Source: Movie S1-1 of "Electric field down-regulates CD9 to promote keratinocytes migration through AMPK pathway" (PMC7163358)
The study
The authors culture keratinocytes (the human HaCaT line and primary mouse keratinocytes), apply a direct-current electric field of 200 mV/mm like that found at skin wounds, track single cells by time-lapse, and test whether the membrane protein CD9 and AMPK signalling are involved in how the cells respond.

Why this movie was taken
According to the supplementary legend it is the no-field control, to be compared with a matching movie of cells in the field. Untransfected HaCaT cells were plated on a slide and filmed for 3 hours with no field and no drug. There is one panel, in greyscale transmitted light (it looks like phase contrast), with no fluorescent marker. Images were taken every 5 min; the 37 frames fit 3 hours. No clock or scale bar is visible in the frames seen, and the pixel size is not stated.

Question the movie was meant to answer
How do individual HaCaT cells behave over 3 hours when no electric field is applied, in terms of shape, arrangement, distance moved and any direction of movement?

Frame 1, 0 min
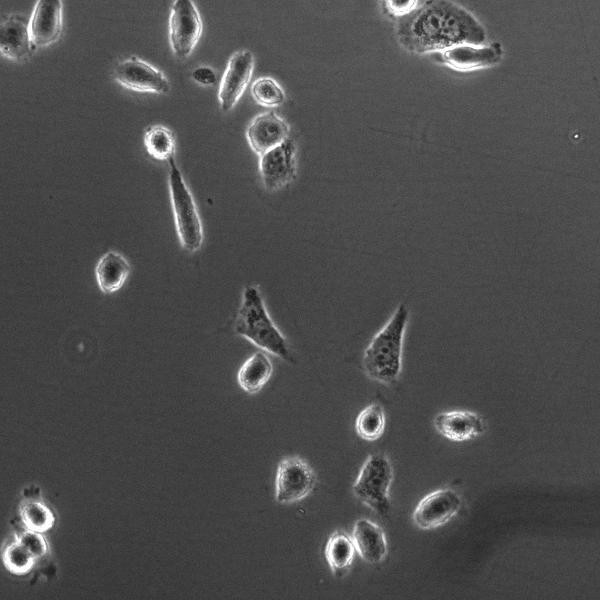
These are HaCaT cells, a spontaneously immortalised human epidermal keratinocyte line, plated sparsely so that most can crawl as individuals rather than as a sheet. A keratinocyte moves by polymerising actin into a thin lamellipodium at its front, gripping the substrate through integrins, and pulling its rear forward with actomyosin. In other work, cells without an external cue still polarise spontaneously, but their fronts arise and turn with little common direction; a wound-like field biases that front, usually toward the cathode in keratinocytes. This control asks what shape, speed and direction the cells adopt with no field.

At the start the population is mixed in its adhesion and spreading. Some cells are rounded or oval with bright phase halos, so they are thick and weakly spread, including a tight cluster of three that may be loosely attached, dividing or unhealthy. Others lie flat and dark enough to show internal granules and probable nucleoli, such as two tapered, triangular cells and one very broad cell. The tapered ends look like tails, probably marking existing polarity, but one frame cannot show which end leads. Long axes point in various directions, with no obvious shared alignment. Several cells touch in pairs, so neighbour contact could also influence their movement.

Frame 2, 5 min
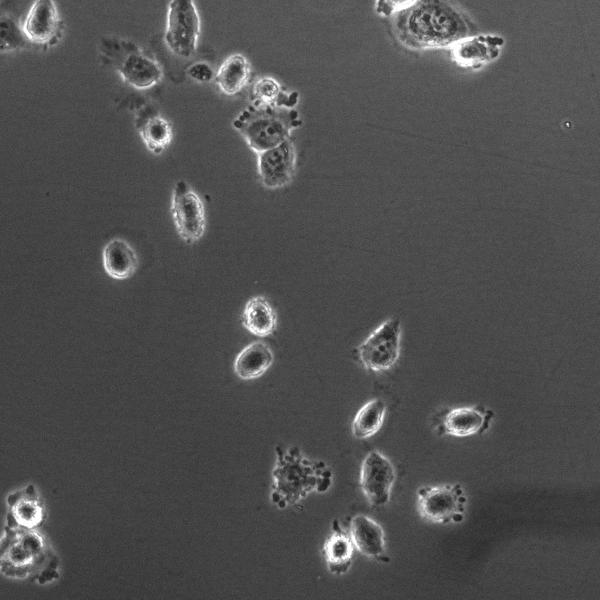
Within five minutes, many of these HaCaT cells reorganise their edges: some contract and round up, while others push out lobed protrusions. The long cell draws in its thin tip, which had reached the neighbouring round cell, while its broad end barely moves. One triangular cell pulls in both points to become a compact, haloed oval. This speed suggests actomyosin contraction with release of adhesions.

Elsewhere, dark knobs crowd the edges of several cells, most around one flattened cell low in the field. They are probably blebs, where pressure pushes out membrane that has come away from the cortex, though thick ruffles could look similar. Being so widespread, they may be a response to handling, temperature or medium change; cell death cannot be excluded yet. Thin veils also spread from two upper cells and the lower cluster, arguing against earlier doubts about that cluster's health or attachment. Protrusions point different ways, and small shared shifts are stage drift, so there is no common direction.

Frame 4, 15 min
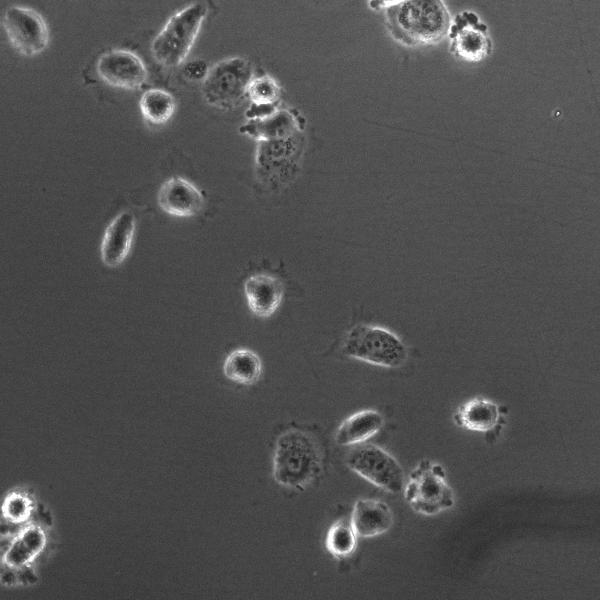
The cells are cycling between spreading and contraction, and few have travelled far once stage drift is subtracted. The flattened, knob-covered cell replaced its knobs with a broad, fringed veil by 10 min, then drew much of that in by 15 min. Another cell lost its knobs, became a smooth spindle, then rounded up with new ones. Such reversibility makes death unlikely for these cells and fits alternating actin-driven extension and cortical contraction; some knobs may be folded ruffles rather than blebs.

Polarity is just as unsettled: the remaining triangular cell rounded and then re-elongated roughly across its former axis. In the upper chain, one haloed cell flattened, while the lowest spread away from its neighbour. A touching pair separated between 10 and 15 min, the upper cell extending short projections from its far side. This resembles contact inhibition of locomotion, though chance separation remains possible. No shared direction has emerged.

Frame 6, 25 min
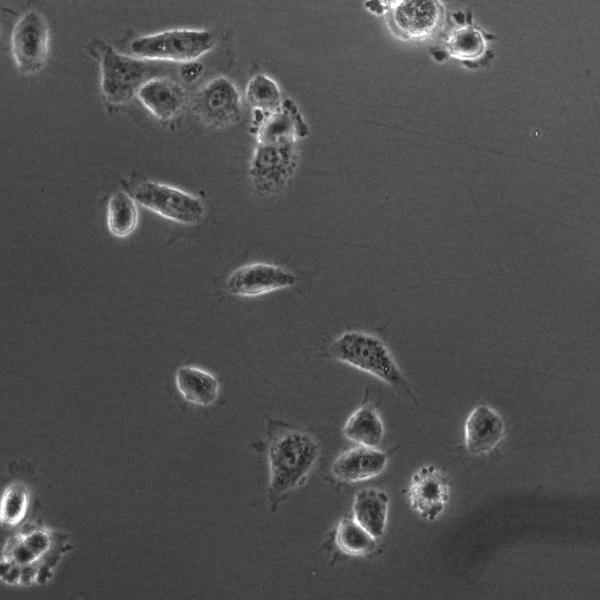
Some HaCaT cells now turn their shape cycling into real travel, though each on its own course. The small round cell that had left its partner moves more than its own diameter in ten minutes, in two similar steps away from that partner, while lengthening and flattening. The partner shifts only slightly and re-elongates sideways, so their widening gap is compatible with contact inhibition but doesn't prove it. Elsewhere contact does not repel: two separate cells meet, and the lower pair stays joined.

Spreading is gaining over rounding. In the upper group, a haloed cell flattens and its neighbour spreads a broad veil, probably as adhesions mature. The knobbed cell at the right becomes a smooth, pointed spindle by 20 min, then a compact oval, again arguing against death, although one nearby cell still keeps its knobs. The granular crescent cell draws out a thin tapered end, perhaps a trailing tail. Axes keep rotating, without common alignment.

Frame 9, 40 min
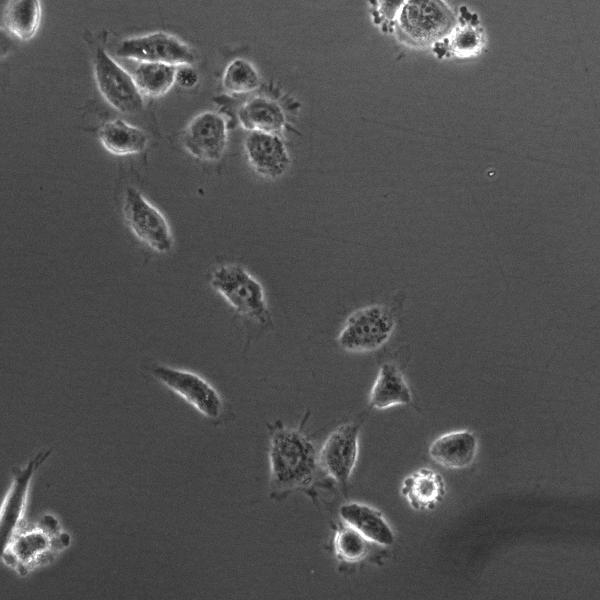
Individual HaCaT cells are now clearly motile, but each renews its polarity on its own. The small oval cell that met its elongated neighbour detaches and travels well over its own length away from it, while the neighbour mainly rotates. My earlier statement that this contact did not repel now looks premature. The stacked pair lower down also separates: one cell leaves as a triangle, and the other moves onto the spread cell beside it. Other contacts persist, so repulsion is not universal.

The central spindle shows polarity being contested: it extends protrusions at both ends until 35 min, then shortens and pivots by 40 min, probably as adhesions release and myosin contracts. The granular cell withdraws its thin end as its body advances the opposite way, supporting a trailing tail.

Spreading is not steadily winning: in the upper chain, the lowest cell draws in its veil while the knobs above give way to spikes. Net movements still lack a shared direction.

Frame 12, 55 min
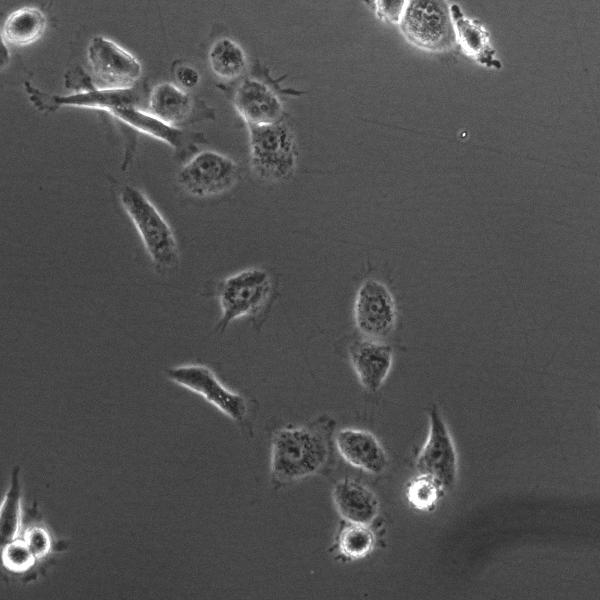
The HaCaT cells now shape one another as much as they move, and contact often joins rather than repels. In the upper-left group, the oval cell stretches into a spindle alongside its neighbour within five minutes. That neighbour then elongates and, by 55 min, sends a thin process outward, ending in a ragged fan, probably actin-rich membrane. The triangular cell narrows, advances to the granular cell and re-broadens against it, while another cell moves onto the bright, knobbed round cell and tapers at its far end.

Other cells do part: one leaves the spiky upper chain behind a spreading veil, and a lower cell separates from its broad neighbour after losing its thin tail. The isolated lower spindle travels with its broad, veiled end leading and its thin end following, fitting front–rear polarity. The central cell instead swings its axis and forms a new tail. With little stage drift here, these differing paths still show no common direction.

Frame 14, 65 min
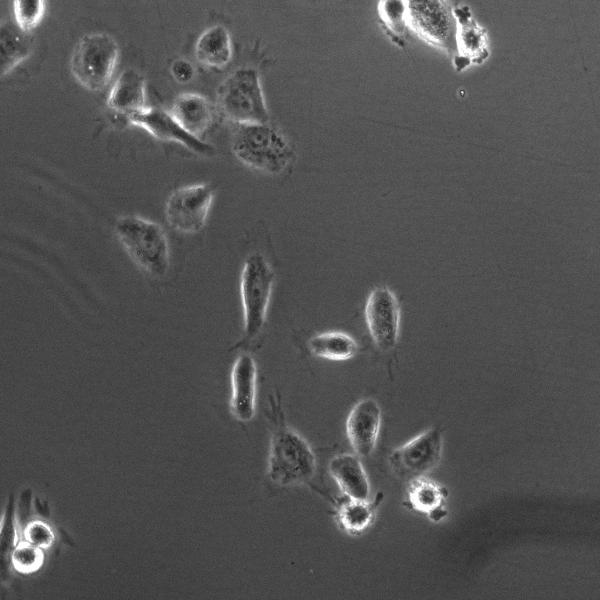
HaCaT cells keep resetting their polarity during this interval, often after contracting their rear. The isolated lower spindle snaps its thin tail in by 60 min, becoming a short dumbbell, then re-elongates along a new axis; this probably reflects adhesion release under myosin tension, and its earlier front–rear order did not fix its course. The central cell instead keeps its tail and stretches between it and a veil at the other end, while its body barely advances. The fanned process in the upper-left group withdraws without becoming a front.

The pair at the right separates: the lower cell turns, extends projections away from its partner and moves that way, consistent with contact inhibition. Elsewhere, the lower chain of three shifts together by about half a cell length. Its rounded member follows, perhaps towed by its neighbour, losing and regaining knobs. The granular cell leaves the spindle group in nearly the opposite direction, reaching the elongated cell. Even this local coordination therefore produces no shared heading.

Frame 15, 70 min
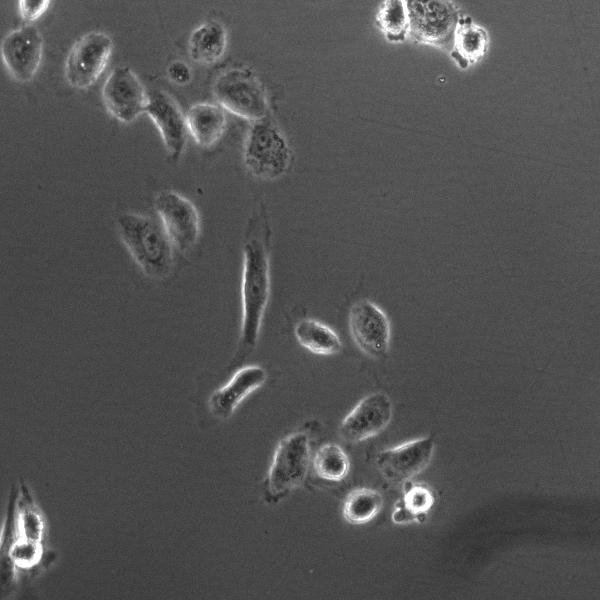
The lower chain of HaCaT cells breaks apart within five minutes, so its earlier joint movement rested on temporary contacts. The middle cell contracts into a haloed sphere beside the spread cell; the end cell, most likely the previously knobbed one, becomes a smooth oval with a clear gap. The top cell flattens and turns. Adhesion release with cortical contraction probably explains the rounding; mitotic rounding can't be excluded, but no division is visible. The spread cell also withdraws its long process and thin tail and narrows.

The central cell does the opposite, stretching further between its forward veil and long tail, as if its front pulls against a rear still attached. The cell beneath it pivots and broadens a veil at the end away from that tail. In the upper-left group, the spindle shortens and swings round, while the triangular cell to its south settles alongside the granular one. With background marks fixed, these shifts are real but share no heading.

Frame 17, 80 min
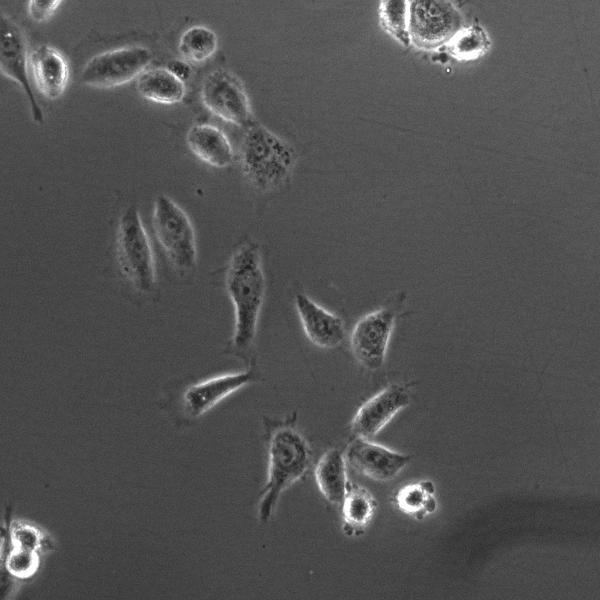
The HaCaT cells now reverse several recent states. The central cell's tug-of-war ends without advance: its forward veil narrows, then both ends pull in while the nucleus barely moves. My reading of a front dragging an attached rear therefore looks too simple; front adhesion or protrusion probably failed too.

The haloed sphere in the lower group flattens by 80 min as a single cell, with no division, making mitotic rounding unlikely and fitting transient contraction. The nearby smooth oval meanwhile becomes bright and knobbed again. The spread cell sends veils from both ends, then concentrates into a broad body with a tail.

Beneath the central cell, its neighbour advances with its veil leading and a tapering tail behind. Contacts remain mixed: the granular and triangular cells lie parallel as a gap opens, while the right-hand pair meets again, one partner extending projections from its far side. Two upper-left cells swing together while another travels away, so coordination stays local.

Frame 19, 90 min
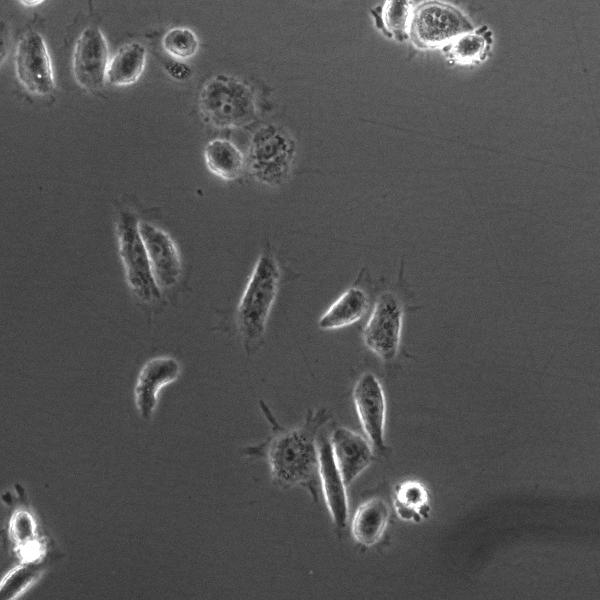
HaCaT cells now show both sides of spontaneous polarity: one holds its course while another loses its single axis. The cell beneath the central one pulls in its tapering tail by 85 min, then advances further toward its former veiled end, moving nearly a cell length overall and curving into a crescent with its convex side forward. This fits rear release under myosin tension while the front persists. The spread cell instead withdraws its tail and sends narrow processes several ways, yet its nucleus barely moves, probably because competing protrusions cancel.

In the lower-left cluster one cell drops out of this cycling. It is still a smooth round cell at 85 min, but by 90 min a ragged, very bright granular mass sits in its place, between two cells of ordinary outline. This probably marks cell death; phase contrast cannot tell apoptosis from lysis, and nothing here reports the cause.

Contact again favours side-by-side packing. Beside the spread cell, one cell thins into a spindle as its triangular neighbour closes against it, and the gap between granular and triangular cells shuts. In the right-hand pair, the tapered cell follows its partner rather than recoiling. Headings remain mixed.

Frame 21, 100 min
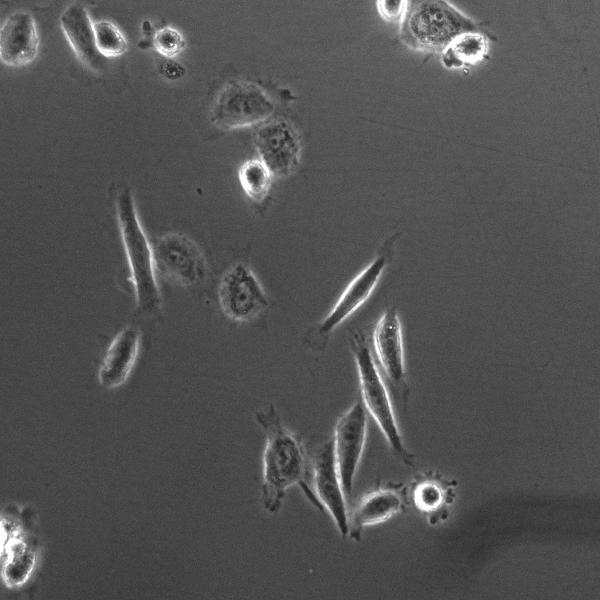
HaCaT cells in the lower right now align locally by stretching and sliding past one another, an arrangement that contact alone can probably produce without a field. The right-hand pair parts: its granular member narrows, reaches the frilled end of the spindle below by 95 min, then slips alongside it by 100 min. Its former partner stretches along a different axis, with thin membrane at both ends, so its leading end is unclear. Farther down, the triangular cell thins into another spindle. Their axes are similar, but they share no heading.

The crescent cell keeps travelling, covering most of its own length again, trailing a tail at 95 min that it withdraws to become an oval; its polarity has outlasted its shape changes. The central cell instead pulls in both ends and broadens with little net movement. Reversals remain quick: in the upper group, the small haloed cell flattens against its neighbour by 95 min, then rounds up at that neighbour's far end, probably through renewed cortical contraction.

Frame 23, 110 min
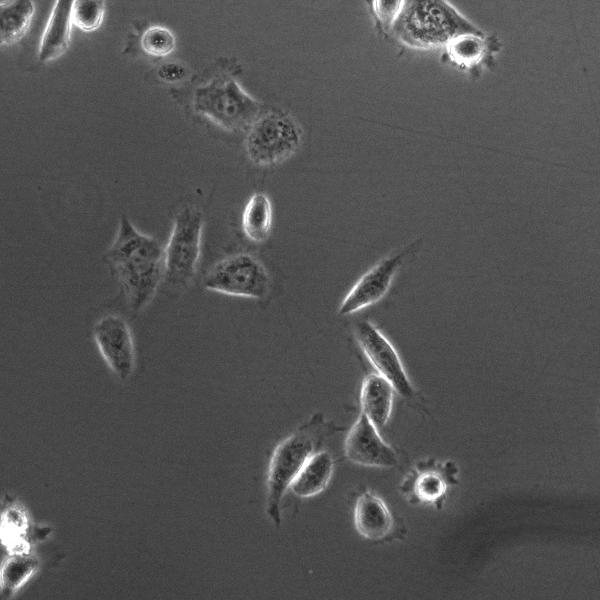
The lower-right alignment of HaCaT cells proves temporary, so contact can line these cells up but doesn't hold them as spindles. The long spindle there shortens by 105 min and probably becomes the compact oval at 110 min, while its granular neighbour stays elongated. The triangular cell broadens again, and the spindle beside the spread cell contracts to an oval pressed against it. Adhesion release under myosin tension could explain this rapid shortening. The spread cell itself moves from several competing processes to one long axis, with a ragged veil at one end and a tapered tail at the other, so it may be regaining polarity.

The small haloed cell leaves the upper group by 105 min and by 110 min has travelled nearly its own length away, showing that a thick, poorly spread cell can still migrate. The long cell to the left flattens into a broad, angular shape. Below it, the probable former crescent swings its axis with little net movement. Headings remain mixed.

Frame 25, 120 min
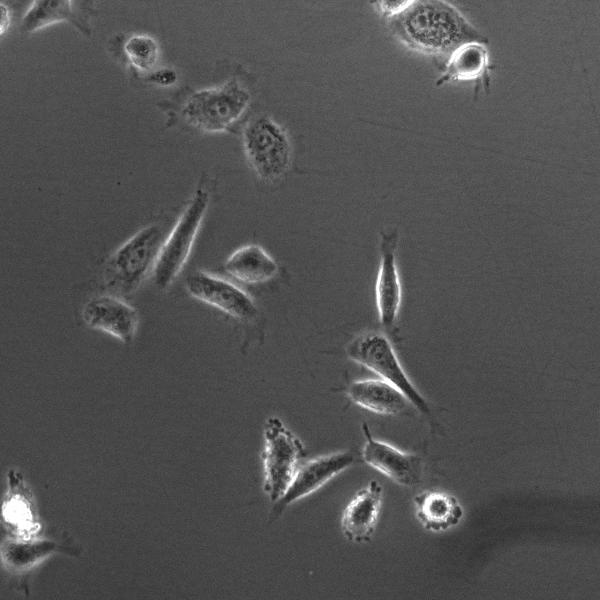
Persistent HaCaT travel continues alongside rapid loss of polarity. The small haloed cell keeps the heading it took on leaving the upper group, covers about its own length again, reaches the probable central cell and by 120 min flattens along it. That neighbour narrows alongside it and extends fine projections from its far side, so contact reshapes both cells without immediate recoil. Meanwhile the migrating cells of the upper-left group reach or cross the edge of the field, leaving fewer cells from which to judge direction.

The spread cell was not securely regaining polarity, as I suggested: it pushes a broad process sideways at 115 min, then contracts into a knob-edged body, probably by cortical contraction and blebbing. The oval pressed against it stretches into a spindle.

The triangular cell parts from the compact oval, leaving a thin process toward it while a veil forms at the opposite end, compatible with contact inhibition. The granular spindle broadens one end and keeps a tail, but its nucleus advances little. The cell above shortens, then re-elongates on a rotated axis. Headings remain mixed.

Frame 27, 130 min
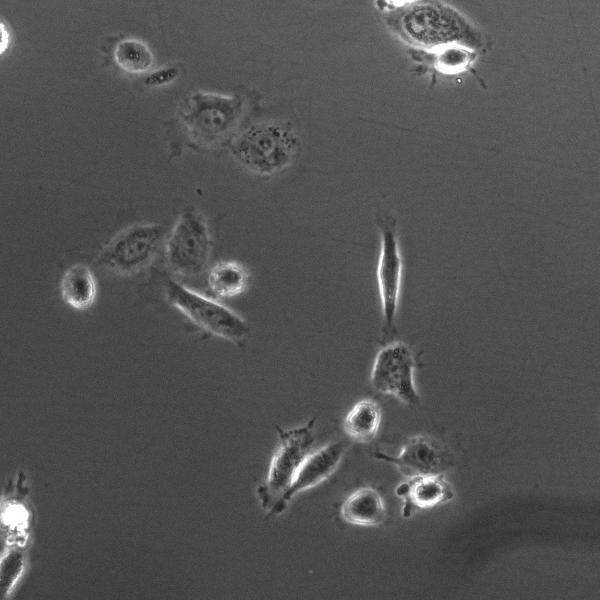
Rounding and spreading run side by side in neighbouring HaCaT cells, so the trigger is probably local to each cell, not a field-wide cue. The small haloed cell that had flattened along the central cell rounds up again, as does the lower-left member of that group while it moves off by about its own length. The compact oval also rounds as it slips from the granular spindle. Cortical contraction with adhesion loss fits best; no division is visible.

The granular spindle keeps its tail at 125 min, then draws most of it in and broadens by 130 min, consistent with delayed rear release. The slender cell in the left group also draws in its narrow tip and flattens into a broad body, so shortening goes with spreading here rather than with rounding.

The triangular cell advances veil-first, trailing its thin process, and meets the knobbed cell moving toward it. The spread cell replaces its knobs with a spiked veil and aligns beside the spindle. Headings remain mixed.

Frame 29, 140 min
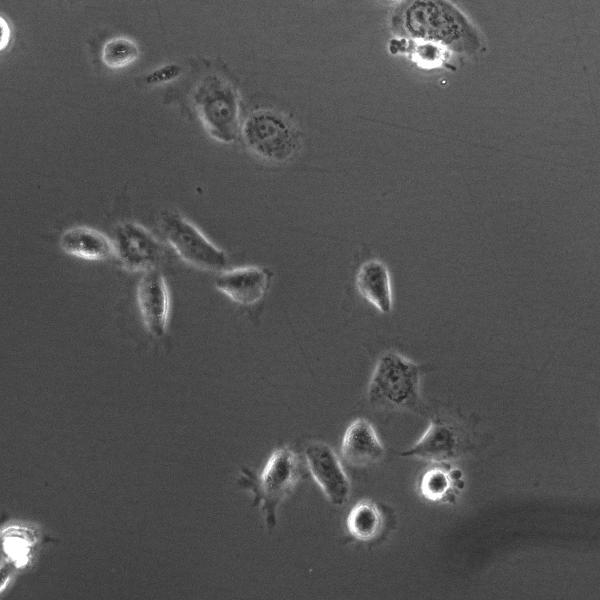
The rounding seen at 130 min reverses within five to ten minutes, so it was transient contraction in these HaCaT cells, not mitosis. The small haloed cell re-elongates and then pushes a veil away from its neighbours. The compact oval flattens into a triangle reaching the granular cell, then pulls its tip back. The lower-left group member respreads and covers nearly its own length, meeting its neighbour again from another side, so it is migrating round that cell while it changes shape.

Other cells reset their axis by contracting first. The former central cell, long and slender at 130 min, shortens by 135 min and re-extends at a steep angle to its old line; its body shifts by most of a cell length, so repolarising did not stop its travel. The spindle beside the spread cell loses its tail, becomes compact and lengthens nearly crosswise, opening a gap. Adhesion release probably frees each cell to polarise afresh. The isolated spindle withdraws its upper end and then its tail, yet its body moves little.

The knobbed cell swaps its knobs to the opposite side, fitting short-lived blebs. With background marks fixed, headings remain mixed.

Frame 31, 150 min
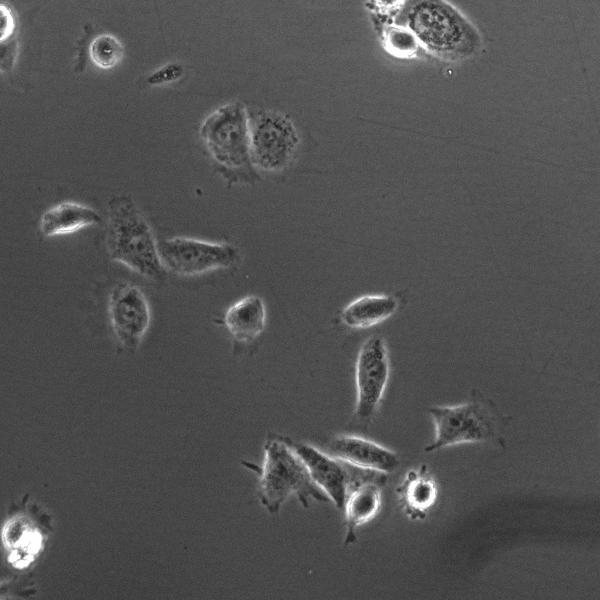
Contact is now gathering some HaCaT cells into small groups, without fixing their shape or heading. In the upper pair of flat cells, which touched only at a corner at 140 min, one cell slides alongside the other until they share a nearly straight border by 150 min. This could be the start of cadherin-based adhesion, but phase contrast cannot show junctions. In the lower group, the spread cell draws back and blebs at 145 min, then flattens against the adjacent spindle. The compact oval lengthens and swings in beside them, while the haloed round cell arrives with a thin tail on its far side, so the gap seen earlier was temporary.

Other cells leave. The triangular cell pulls away from the knobbed cell behind a broad veil, its concave rear under probable myosin tension. The small haloed cell detaches from the left group and moves nearly its own length. The teardrop cell shortens, then re-elongates almost crosswise above the narrowing granular cell. With background marks fixed, headings remain mixed.

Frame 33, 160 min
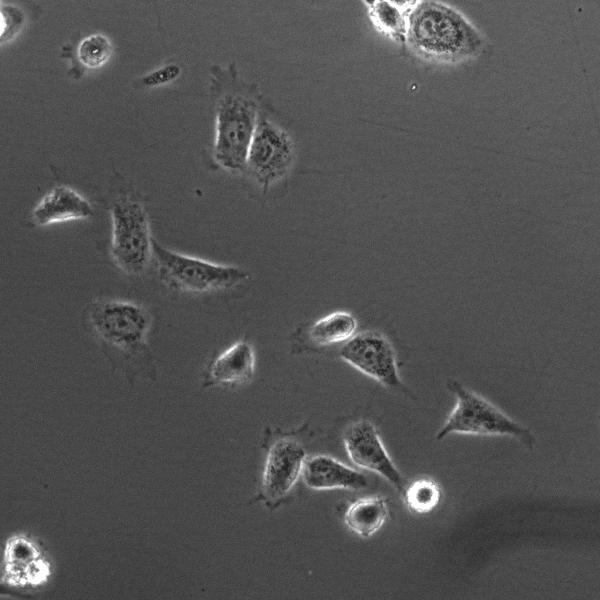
The small lower group of HaCaT cells loosens within five to ten minutes, so its packing at 150 min was mostly transient contact. The haloed round cell withdraws its tail and parts, while the former compact oval becomes a teardrop, its broad end moving away from the bright knobbed cell and its thin tail still reaching toward it. This fits a new front forming before the rear releases. The spread and spindle cells stay in contact but reshape. The knobbed cell becomes a smooth sphere, probably by retracting its blebs; mitotic rounding remains possible.

The upper flat pair keeps its straight border, though one partner withdraws its lower fringe and spreads a veil at the opposite end while the other shifts the opposite way. Any junctions must therefore allow sliding.

The small haloed cell travels about its own length behind a leading veil, showing persistence without a field. The oval above the granular cell moves off at an angle, while the granular cell advances broad-end first and touches it. Headings remain mixed.

